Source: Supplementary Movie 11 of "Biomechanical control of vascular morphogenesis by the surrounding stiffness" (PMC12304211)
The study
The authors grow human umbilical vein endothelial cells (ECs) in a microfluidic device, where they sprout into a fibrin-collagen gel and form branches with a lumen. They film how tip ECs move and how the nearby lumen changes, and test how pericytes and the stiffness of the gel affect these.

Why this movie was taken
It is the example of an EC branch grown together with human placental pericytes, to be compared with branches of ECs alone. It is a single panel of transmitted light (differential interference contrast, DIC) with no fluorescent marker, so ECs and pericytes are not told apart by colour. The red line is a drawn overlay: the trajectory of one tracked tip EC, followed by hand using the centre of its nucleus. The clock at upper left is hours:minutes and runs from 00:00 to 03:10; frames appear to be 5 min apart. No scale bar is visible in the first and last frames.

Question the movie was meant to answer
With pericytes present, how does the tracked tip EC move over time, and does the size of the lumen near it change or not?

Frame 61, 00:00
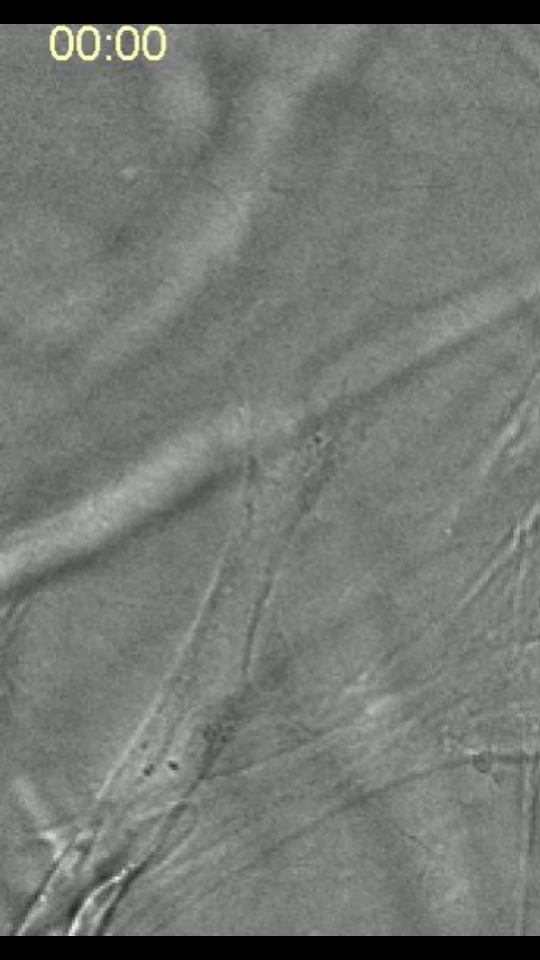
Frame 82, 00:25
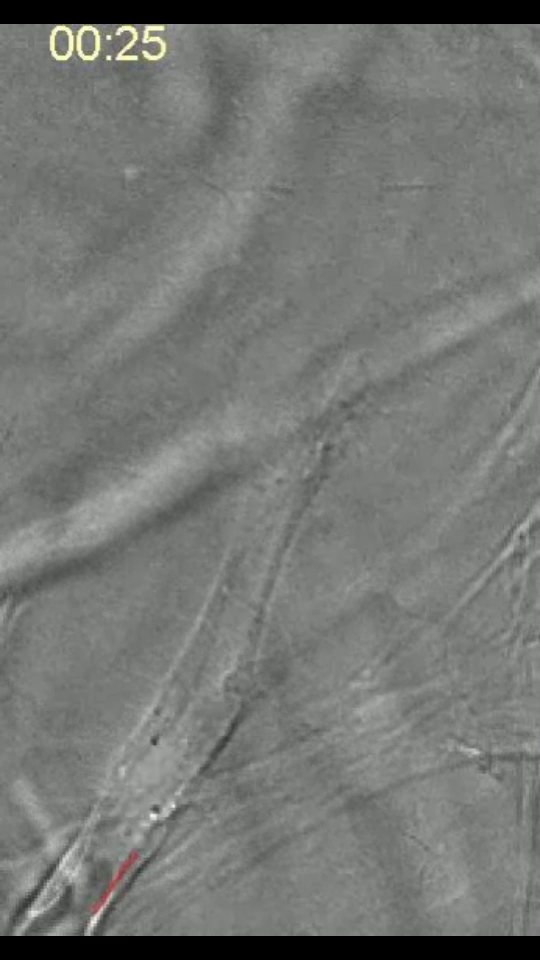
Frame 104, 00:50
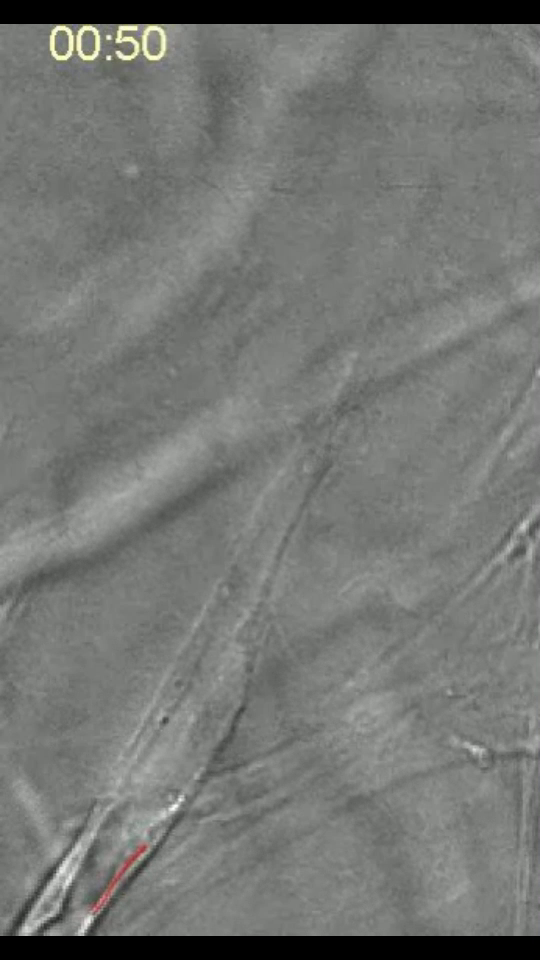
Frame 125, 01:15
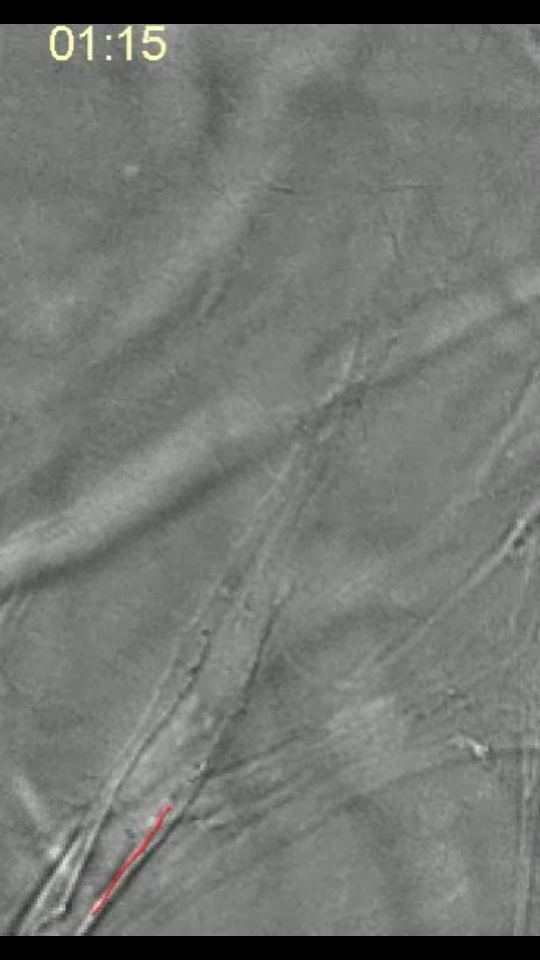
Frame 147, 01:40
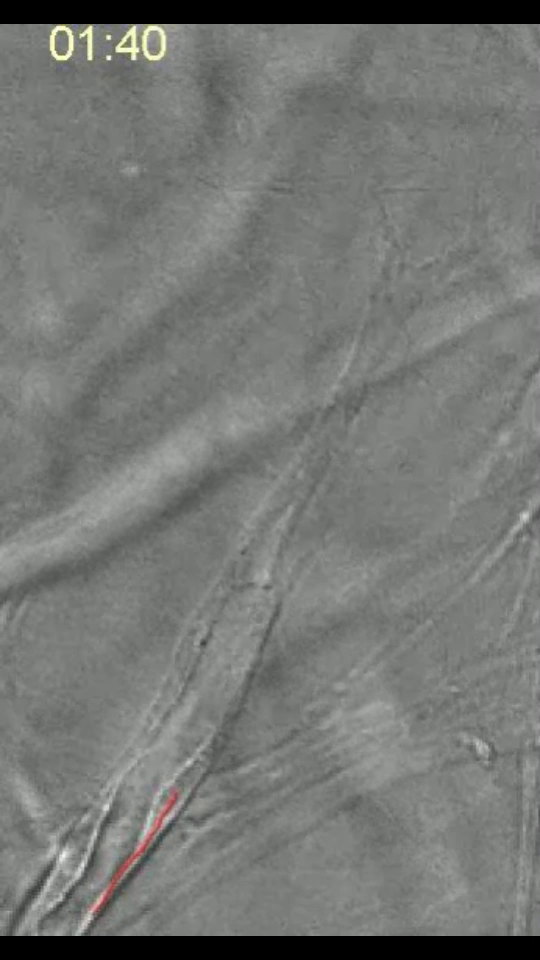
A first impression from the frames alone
One dark granule drifts toward the base while the tracked nucleus and the other granules advance. Seen: a single dark granule lies ahead of the nucleus at 00:10. It steps baseward through 00:15, 00:20 and 00:25, holds to about 00:35, is farther back by 00:45, and a similar granule is behind the nucleus at 01:10. Over the same period the nucleus, the refractile granules just ahead of it and the opposite-wall granules move frontward or hold. The notes do not mention this granule. Inference: it may be an organelle carried rearward past the nucleus inside the tracked cell, a particle in the lumen moved by slow back-flow, or a marker of another cell sliding backward. The slow, nearly steady drift that stops when the nucleus stops suggests rearward cytoplasmic transport more than free flow. If it lies in the lumen, it would be the only hint here of fluid movement or connection to the parent channel.

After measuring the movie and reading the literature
One dark speck briefly drifts backward, then fades
In a growing vessel sprout, one dark speck (1 of 1 movie where it could be followed) creeps about 4 micrometres toward the base in a quarter of an hour while the tracked cell's nucleus advances toward it, but the claim that it ends up behind the nucleus is not shown, because a faint dark mark was already at that spot before the speck could have got there.

Two tests this finding needs cannot be run: there is no membrane label or second focal plane to say which cell holds the speck, and nothing between the 5-min images. The claim is therefore limited to one granule in one movie.

Cells building a new vessel carry vesicles, lipid droplets and debris that appear as dark specks in DIC. The question was whether one of them travels from the front of a tip cell, past its nucleus, to the rear.

Part of this is real. Using one image per 5-min time point, a compact dark spot is secure at 6 of 6 times from 00:10 to 00:35. It moves baseward from (170,795) to (156,809) by 00:25, then barely moves. Gel marks are stable, and an opposite-wall granule moves 30 px the other way, so drift is excluded. On the paper's distance scale, it moves about 4 um in 15 min while the nucleus advances about 8 um.

The rest is weak. At 00:40 the spot is faint; at 00:45 a spot appears 19 px away, the largest step, while the nucleus is paused. If it is the same granule, the drift does not stop with the nucleus; if not, the track ends near 00:40. The granule is ahead of the nucleus centre at all 8 times. The 01:10 granule sits at (128,832), where a weaker dark spot was present at 7 of 7 times from 00:00 to 00:30. Only 2 of 278 control windows match that spot both early and at 01:10, so a fixed or recurring mark is likely. Against me: this spot fades in between, the place was chosen after seeing it, and the 00:45 and 01:10 spots resemble the granule in size and darkness. The late links are unproven rather than refuted.

What it is remains inference. A free luminal particle should, by a standard diffusion estimate, wander many micrometres between images; this one held within about a micrometre for 15 min. A cell-bound granule is the better reading. Its speed, about 15 um/h, lies within listed backward velocities of whole endothelial cells in sprouts (PMC6594931), so an overlapping cell sliding back explains it as well as rearward transport.

Other movies give no secure repeat: slow baseward tracks in Movies 2 and 3 have insecure links, and three others appear too coarse. The source paper, including Fig. 5 and Supplementary Fig. 10, does not show or discuss the granule.

Verdict: a genuine but brief and ordinary drift of one speck. It does not show lumen flow or passage past the nucleus.

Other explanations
1. Rearward transport inside the tracked cell (about 15%; past its nucleus, about 5%). For: it lies against the wall just ahead of the nuclear bulge; 00:45 and 01:10 spots are similar in size and darkness. Against: ahead of the nucleus at 8 of 8 time points including the doubtful last two; it jumps at 00:45 while the nucleus is paused, so "stops when the nucleus stops" fails if it is the same granule; refractile granules of the cell go forward. 
2. Another overlapping EC or pericyte sliding back (about 30%, one form of the best explanation). For: speed. Against: no outline seen. 
3. Free particle in slow luminal back-flow (about 5%). Against: by a Stokes-Einstein estimate a free micron-sized particle would wander roughly 10 um between images, yet it held within a few px for 00:25-00:40. Wall-stuck particle not excluded. The estimate was not measured. 
4. Drift, compression, repeated frames (under 3% for 00:10-00:35). 
5. Different spots joined by eye: likely (about 75%) for 01:10, about even (40%) for 00:45.

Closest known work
PMC6594931 (opened, passages) is nearest: in aortic sprouts some ECs turn back to the base ("U-turn" cells), backward velocities about 7-25 um/h. Same: slow baseward motion in an elongating sprout. Different: labelled nuclei of whole cells over hours, not one unlabelled granule over 15 min. 
PMC12304211 (source, opened): ECs move forward and backward; no granules tracked. 
PMC5898915 and PMC9314429 (not opened; listing only): microtubules and polarity in sprouting ECs; macropinocytosis and lysosomal exocytosis in glioblastoma ECs. 
Bidirectional organelle transport is textbook knowledge, not checked here in a paper. What is left as new: only this one granule's short path, with no new mechanism.

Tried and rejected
Link back to the 00:00 spot: no adequate 00:05 intermediate. Link on to 01:10: position already holds a dark spot, matched jointly by 2 of 278 control windows. Rejecting links by appearance: failed, the spots look alike. Search for a second baseward granule: none of 5+ points at z>9; the tracker did find the frontward granule but misses faint ones. Repeats in Movies 2 and 3: insecure. Literature searches on organelles passing the nucleus and flow in blind sprouts: no direct match.

